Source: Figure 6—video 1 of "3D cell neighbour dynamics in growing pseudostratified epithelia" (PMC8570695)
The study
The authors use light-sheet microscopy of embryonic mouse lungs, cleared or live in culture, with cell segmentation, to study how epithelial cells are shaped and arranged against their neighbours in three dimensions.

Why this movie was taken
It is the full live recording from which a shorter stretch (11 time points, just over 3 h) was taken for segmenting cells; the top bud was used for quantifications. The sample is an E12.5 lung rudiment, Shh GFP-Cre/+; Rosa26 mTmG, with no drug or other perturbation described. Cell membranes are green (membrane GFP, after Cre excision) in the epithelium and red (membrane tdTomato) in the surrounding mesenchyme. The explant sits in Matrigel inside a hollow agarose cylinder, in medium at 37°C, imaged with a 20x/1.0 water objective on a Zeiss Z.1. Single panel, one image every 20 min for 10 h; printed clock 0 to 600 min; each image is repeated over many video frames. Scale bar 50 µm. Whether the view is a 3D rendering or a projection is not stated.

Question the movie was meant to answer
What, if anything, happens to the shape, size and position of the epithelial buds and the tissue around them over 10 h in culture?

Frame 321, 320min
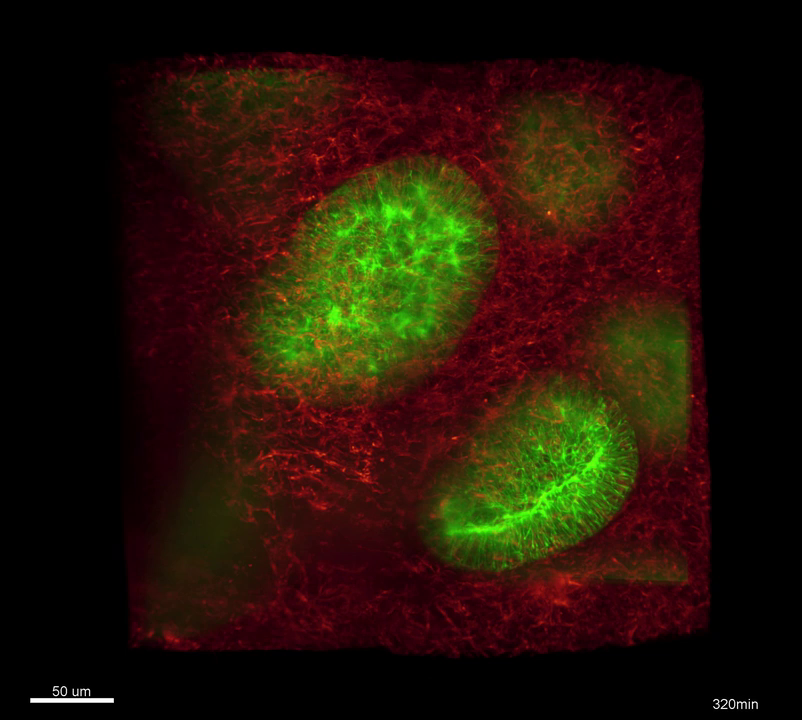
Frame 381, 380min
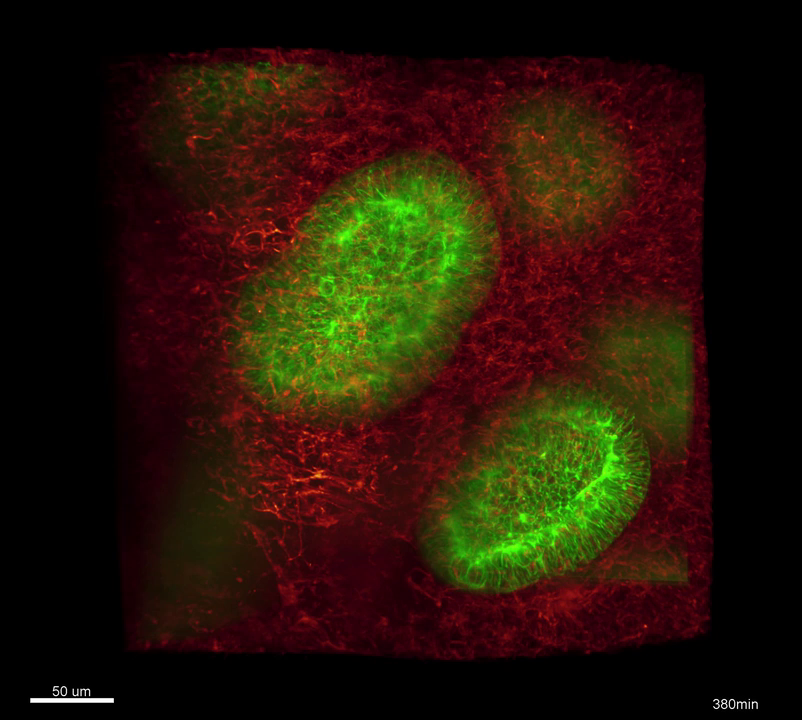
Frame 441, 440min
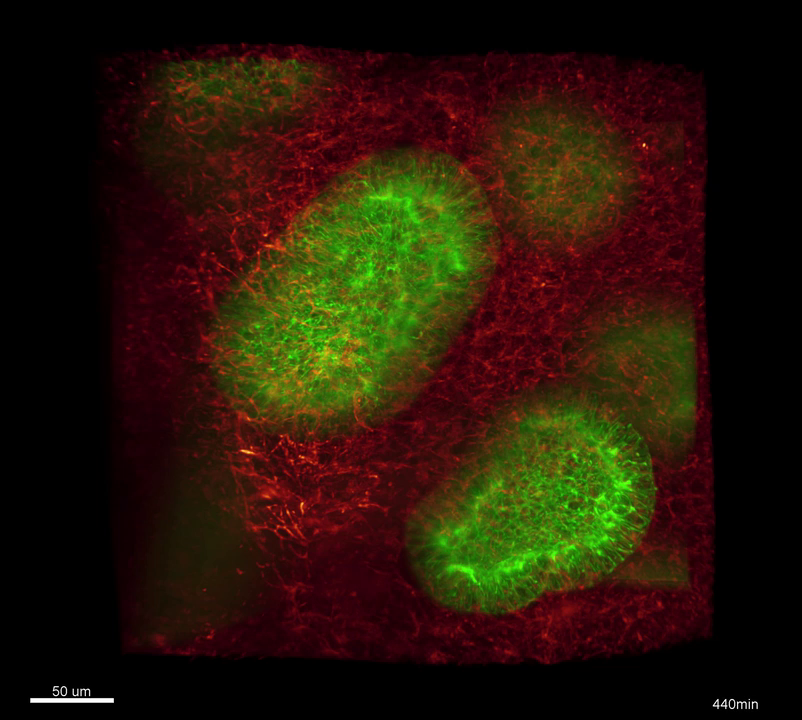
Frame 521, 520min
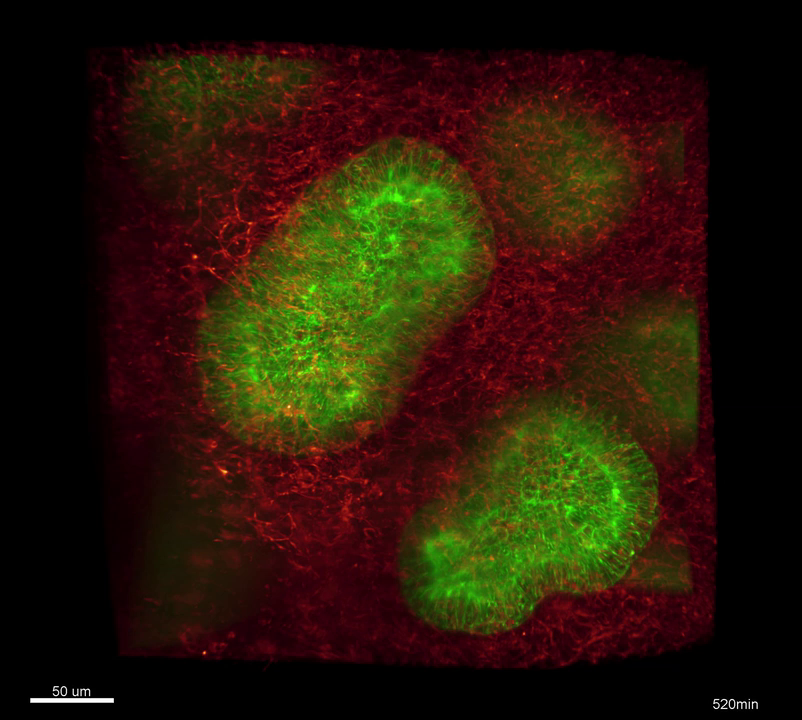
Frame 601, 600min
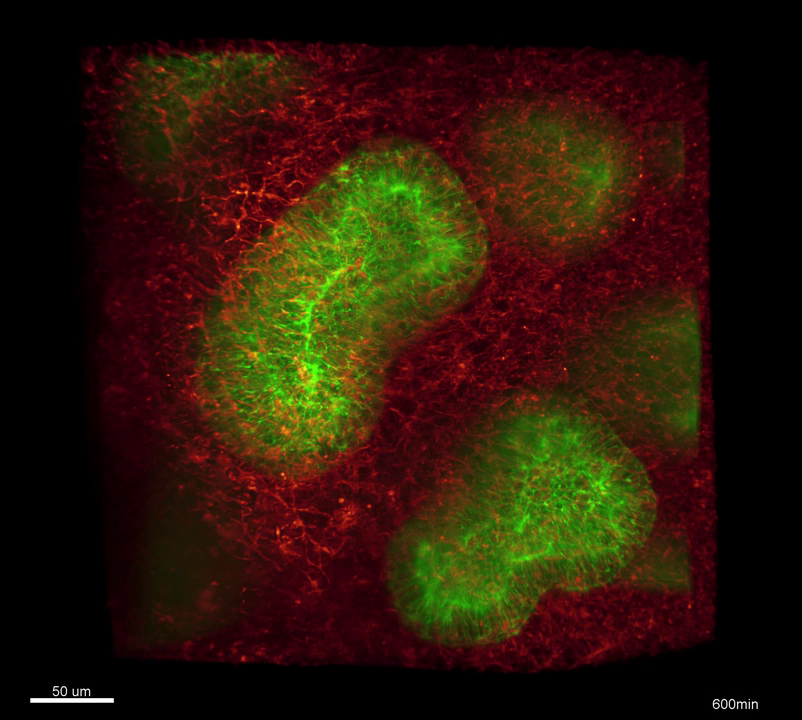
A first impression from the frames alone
The two buds hollow out on the sides that face each other, so the mesenchymal gap widens instead of the buds colliding. Seen: the lower bud's flank facing the upper bud turns concave from about 460 min. The upper bud's facing flank turns concave between 480 and 520 min and deepens to the end. The mesenchymal gap, narrow through mid-movie, is clearly wider by 600 min, although both buds have enlarged elsewhere. Known: FGF10 and SHH crosstalk makes bud growth depend on the mesenchyme nearby. Inference: growth may be held back, or the walls actively folded, where two epithelia come close, as a form of mutual avoidance or a shared stiff mesenchymal region. The earlier notes treated each bud's indentation separately, but their facing positions and close timing suggest one shared local cause.

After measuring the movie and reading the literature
Two splitting lung buds; mutual avoidance unproven
In one pair of embryonic lung buds, the gap between them widens mainly because one bud's wall folds back as it becomes two-lobed, while the other bud hollows on both sides; ordinary bud splitting fits best, but the movie cannot rule out that closeness steers the fold.

The decisive tests, depth in 3D, a second specimen and a perturbation, could not be run. What follows is one bud pair seen in projection.

The first reader saw two lung buds hollow out on the sides facing each other while the gap widened, and suggested mutual avoidance. The shape change is largely there. The upper bud's facing flank is nearly smooth until 440 min and indented by 19-23 µm at 600 min, at four of four thresholds. From 420 to 600 min the gap widened on 12 of 16 lines across it (10 of 14 and 10 of 13 at higher thresholds) and narrowed on two or three, where the lower-left lobes grow towards each other.

The two buds do not share the work. The upper wall retreats on most lines; the lower bud's facing wall hardly moves (median -0.6 to +3.6 µm). The lower bud is waisted, with the far flank deeper at 600 min at all four thresholds (13-19 against 7-15 µm). Two other outlines I made put its facing side deeper, so 'two-sided' is firm but 'deeper on the far side' is not.

I favour ordinary splitting of each bud into two lobes, at about 60%. The source's Figure 6a already shows the upper bud's dent, with sketches of its tip becoming two-cornered. Mesenchyme beside the retreating wall barely followed it (about 0 to -2.5 µm) and instead drifted along the gap, suggesting turning in depth or infilling. Both are inferences.

A test I added cuts the other way. In the upper bud, retreat was greatest where the gap began narrowest (rank correlation -0.84 to -0.95), and around its outline the wall drew in more near other epithelium, although that result vanished with a laxer definition of neighbours. The wall facing the top-right bud also drew in by 4-5 µm, so I withdraw my earlier claim that the upper bud approached that neighbour. A convex flank dented in its middle gives the same facing-side correlation, and the lower bud shows no such relation. Avoidance therefore stays possible for one of two buds (about 22%), but a mutual response is not shown.

Collision avoidance and tip splitting are both established ideas: a lung model has growth falling to zero between close branches, kidney tips avoid collision through BMP7, and a review says branches never collide. What remains new is one wall retreating opposite a neighbour, once. No other movie opened gives an independent pair. Low interest, unless furrow direction is measured across many pairs in the raw 3D data.

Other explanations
1. Closeness restrains or redirects growth (mutual avoidance by FGF10 depletion or a repellent): about 22%. For: upper-bud retreat follows starting gap; the upper wall facing the top-right bud, about 18-25 µm away, also drew in slightly (4-5 µm) while far sides advanced 8-22 µm; similar timing. Against the mutual form: lower-bud wall motion does not follow starting gap in the expected direction (+0.04 to +0.36), its far flank indents as much, and facing lower-left lobes close from 117.5 to 69 µm. The shrinking gap to the top-right bud (31 to 21 µm at threshold 35) is not the upper bud advancing, so I withdraw it as a counter-case; at threshold 45 that gap was 31, 46, 40 late.
2. Viewing effect alone (tilt or sinking, no real fold): about 12%. For: mesenchyme does not follow the wall. Against: the dent appears in the authors' surface segmentation.
3. Shared stiff or muscular mesenchyme: about 4%. No dense band seen in red by eye; no marker imaged.
4. Threshold, bleaching or drift artefact: about 2% for the upper bud (4 of 4 thresholds); real uncertainty for lower-bud depth.

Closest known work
Nearest: PMC3353953 (opened), lung growth model: FGF10 diffusion causes tip splitting, and growth tends to zero where branches come close, giving a self-avoiding tree. Same: lung, splitting, no collision. Differs: a model; predicts slowed growth, whereas here one wall retreats about 25 µm in projection.
PMC4448276 (opened): kidney tips slow and avoid collision, through BMP7, with co-culture and inhibitors. Differs: organ and tests.
PMC8212048 (opened): review stating that branches never collide and avoid close contact, and covering bifurcation and the disputed role of muscle at clefts.
PMC3280966 (opened): lung bifurcation model, no neighbouring-bud measurement.
PMC4589145 (not readable): known only through the review.
Left as new: only the measured retreat of one wall opposite a neighbour, n = 1.

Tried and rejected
Fixed-threshold masks merging the lower bud with its right neighbour; high thresholds cutting off the dim rim (where lower facing depth, 16-24 µm after 500 min at threshold 75, exceeded the far side's 12-17 µm, against my reading); watershed outlines that jumped between time points (which also gave lower facing 18 against far 14 µm at 600 min). Numbers kept come from kymographs, chord depth and line counts. The top-right-bud counter-case was withdrawn after a check. The whole-outline proximity test depends on how neighbours are defined and is not decisive. The right neighbour overlaps the lower bud in projection, so that gap is unusable. Mesenchyme tracks had moderate match scores (0.3-0.7), and those at the far end of the gap moved the other way by 9-23 µm.

